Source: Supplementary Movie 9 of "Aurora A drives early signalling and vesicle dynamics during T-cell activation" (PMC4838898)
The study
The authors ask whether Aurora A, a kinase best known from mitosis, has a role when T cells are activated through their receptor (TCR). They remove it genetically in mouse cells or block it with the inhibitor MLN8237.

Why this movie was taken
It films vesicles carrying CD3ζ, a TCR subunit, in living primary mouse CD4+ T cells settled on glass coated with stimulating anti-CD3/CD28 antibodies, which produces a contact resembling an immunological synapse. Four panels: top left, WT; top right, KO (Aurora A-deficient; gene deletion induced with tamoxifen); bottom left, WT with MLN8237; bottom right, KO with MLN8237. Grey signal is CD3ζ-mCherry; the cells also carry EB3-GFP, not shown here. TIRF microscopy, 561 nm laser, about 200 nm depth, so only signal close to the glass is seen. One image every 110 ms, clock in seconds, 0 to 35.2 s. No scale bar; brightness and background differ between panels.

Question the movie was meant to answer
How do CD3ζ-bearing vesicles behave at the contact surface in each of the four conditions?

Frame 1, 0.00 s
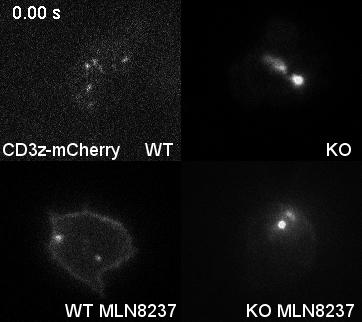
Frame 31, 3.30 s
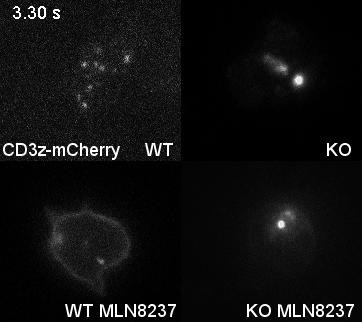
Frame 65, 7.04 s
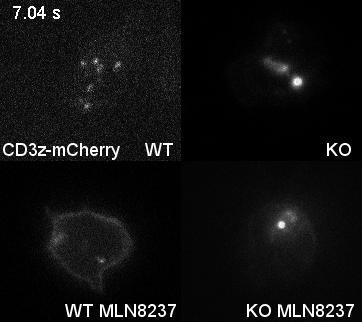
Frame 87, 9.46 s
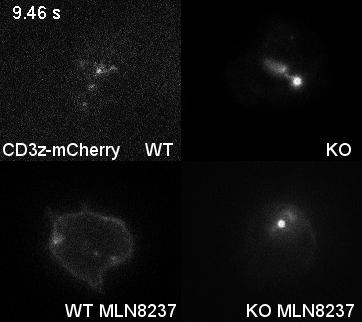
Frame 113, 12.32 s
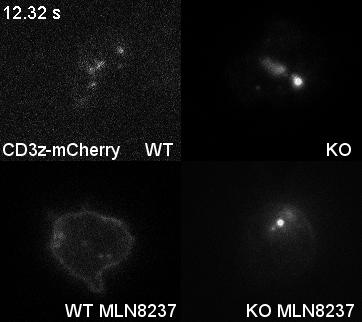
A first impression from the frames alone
The parked KO compartment swells and shrinks over tens of seconds. Seen: its bright area peaks near 4–5 s, is smallest near 16–17 s, is largest near 28–30 s and declines by 35 s, with little travel. The elongated neighbour only dims, so a change in illumination does not explain it. Inference: vertical bobbing on a tether, alternating vesicle influx and loss, or swelling. With just over one cycle, periodicity is unproven. If it bobs, the KO cargo is laterally arrested but vertically mobile, a distinction lateral tracks would miss. Clipping makes area partly a brightness measure.

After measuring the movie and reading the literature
A stalled receptor-carrying body brightens, widens, then fades
In one filmed T cell lacking Aurora A, one large clump of T-cell-receptor cargo that hardly moved sideways more than doubled its signal near the glass and widened, then lost most of that gain, all within about 15 seconds; movement towards and away from the glass is the likeliest cause but was not measured.

T cells keep a store of the receptor subunit CD3z on vesicles that move along microtubules to the synapse. Without Aurora A, the authors count few, slow tracks (Fig. 4f). In their KO example most label sits in two large bodies, one elongated, one compact. The first reader noticed that the compact one swells and shrinks while parked.

The test that would settle the cause, a measurement of height, cannot be made from this file. What follows concerns one body in one cell.

The change is real. Its signal falls from about 31,400 to 21,500 at 15.5 s, climbs to 56,500 at 30.7 s and returns to 28,200, against noise of about 700. Much of the early decline is fading shared with the neighbour. Relative to it, the body stays near 1 until 20 s apart from one flare at 4-5.5 s, reaches 2.8 at 31 s and falls to 1.6. So there is one flare and one transient, not a cycle.

Artefacts do not explain it. The core is clipped until about 33 s, but at 35 s it is unclipped, dimmer than at 16 s and still wider. Neighbour brightness and sharpness and cytoplasm show no matching bump.

The cause is less certain. The rise is lopsided, with a crescent on one flank. The fall has two parts. From 30.8 to 33 s the body mainly narrows at almost constant amplitude, which simple retreat does not predict. From 33 to 35 s it dims at constant shape, size factor 0.98-1.04, and synthetic images show that a 5-10% size change would have been detected. Withdrawal from the evanescent field predicts the second part, not the first. I favour a lumpy organelle that tilts or settles onto the contact and then backs away, at about 50%. Cargo joining and leaving from above (25%) and true swelling or flattening (15%) remain open. Membrane fusion is unlikely, since signal is lost without spreading.

An Aurora A effect is not supported. The large transient appears in 1 of 4 bodies in the two KO cells, and both spots measured in the inhibitor-treated WT cell also change strongly, though those may move laterally. No other movie opened shows a comparable body.

The paper says vesicles enter and leave the TIRF plane but does not describe or plot this event. Dwelling of granules in the TIRF field at T-cell contacts is known. What remains is modest: lateral tracks alone do not show that parked cargo is motionless. Unclipped TIRF alternated with widefield in several KO and WT cells would separate movement from cargo gain.

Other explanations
1. Cargo gain then loss, or a second body arriving from above: about 25%. For: width and total rise together, off-centre; the 31-33 s narrowing would fit departure of that part. Against: the neighbour loses no matching signal (15,700 to 15,000 over 24-29 s), no arriving particles made out; not excludable without z data.
2. True swelling or flattening: about 15%. For: size factor 0.72 to about 1.2 and back. Against: the shape-preserving dimming after 33 s, and lopsided growth.
3. Fusion with the plasma membrane: about 3%. Against: no outward spread; wide ROI 26,500 to 62,300 and back to 31,500-33,800, outer annuli return to start.
4. Global focus, laser angle or illumination: about 2%. Against: neighbour, cytoplasm, sharpness. The weak positive detrended correlation with upper area (0.33) and neighbour (0.28) is too small to carry a 2.8-fold change.
5. Display clipping alone: about 2%. Against: 35 s is dimmer yet wider than 16 s.
6. The cell undersurface moving with the body: about 3%; same signature as the best reading, and not separable from it.

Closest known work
Nearest opened: PMC4838898 (source): same movie; general entry and exit of vesicles from the TIRF plane. Left as new: a time course for one large, laterally parked body.
PMC4546685 (opened, passages): lytic granules in CTLs on anti-CD3/CD28 glass dwell in TIRF for under a second to minutes, fused or not; fusion is brief brightening with a spreading halo. Same surface and method; differs: about 325 nm granules, other cargo, fusion assay. Left as new: slow reversible brightening with widening of a large CD3z body.
PMC6763463 (opened, passages): TCRz-GFP vesicle fusion in Jurkat TIRF; same subunit; differs: small fusing vesicles.
PMC2943471 (opened, passages): NK lytic granules tracked in 3D and TIRF and sorted as immobile, caged, directed; differs in cell and organelle.
PMC9988257 (opened, passages): insulin granules as residents, visitors, passengers before fusion.
Abstract only: PMC5360256, PMC5525284, PMC9478610.

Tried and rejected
Oscillation: rejected (one flare, one transient). Illumination or focus: rejected (neighbour, cytoplasm, sharpness). Clipping only: rejected (unclipped 35 s image). Transfer from the neighbour: no matching loss; a faint bridge is visible at about 1-2 s and 8-13 s and gone after about 14 s (by eye). Lateral spread after fusion: rejected. Pure rigid bobbing: rejected for the rise and for 31-33 s, allowed only for 33-35 s, with a power test. KO-specificity: not supported. 5 s flare: annuli at 9-12 px 1.6x the 3 s value, but scale-only fits at the 4.8 s peak leave rms 8-10 and adding size 7-9; cause unresolved. Jurkat insets: unusable as controls.

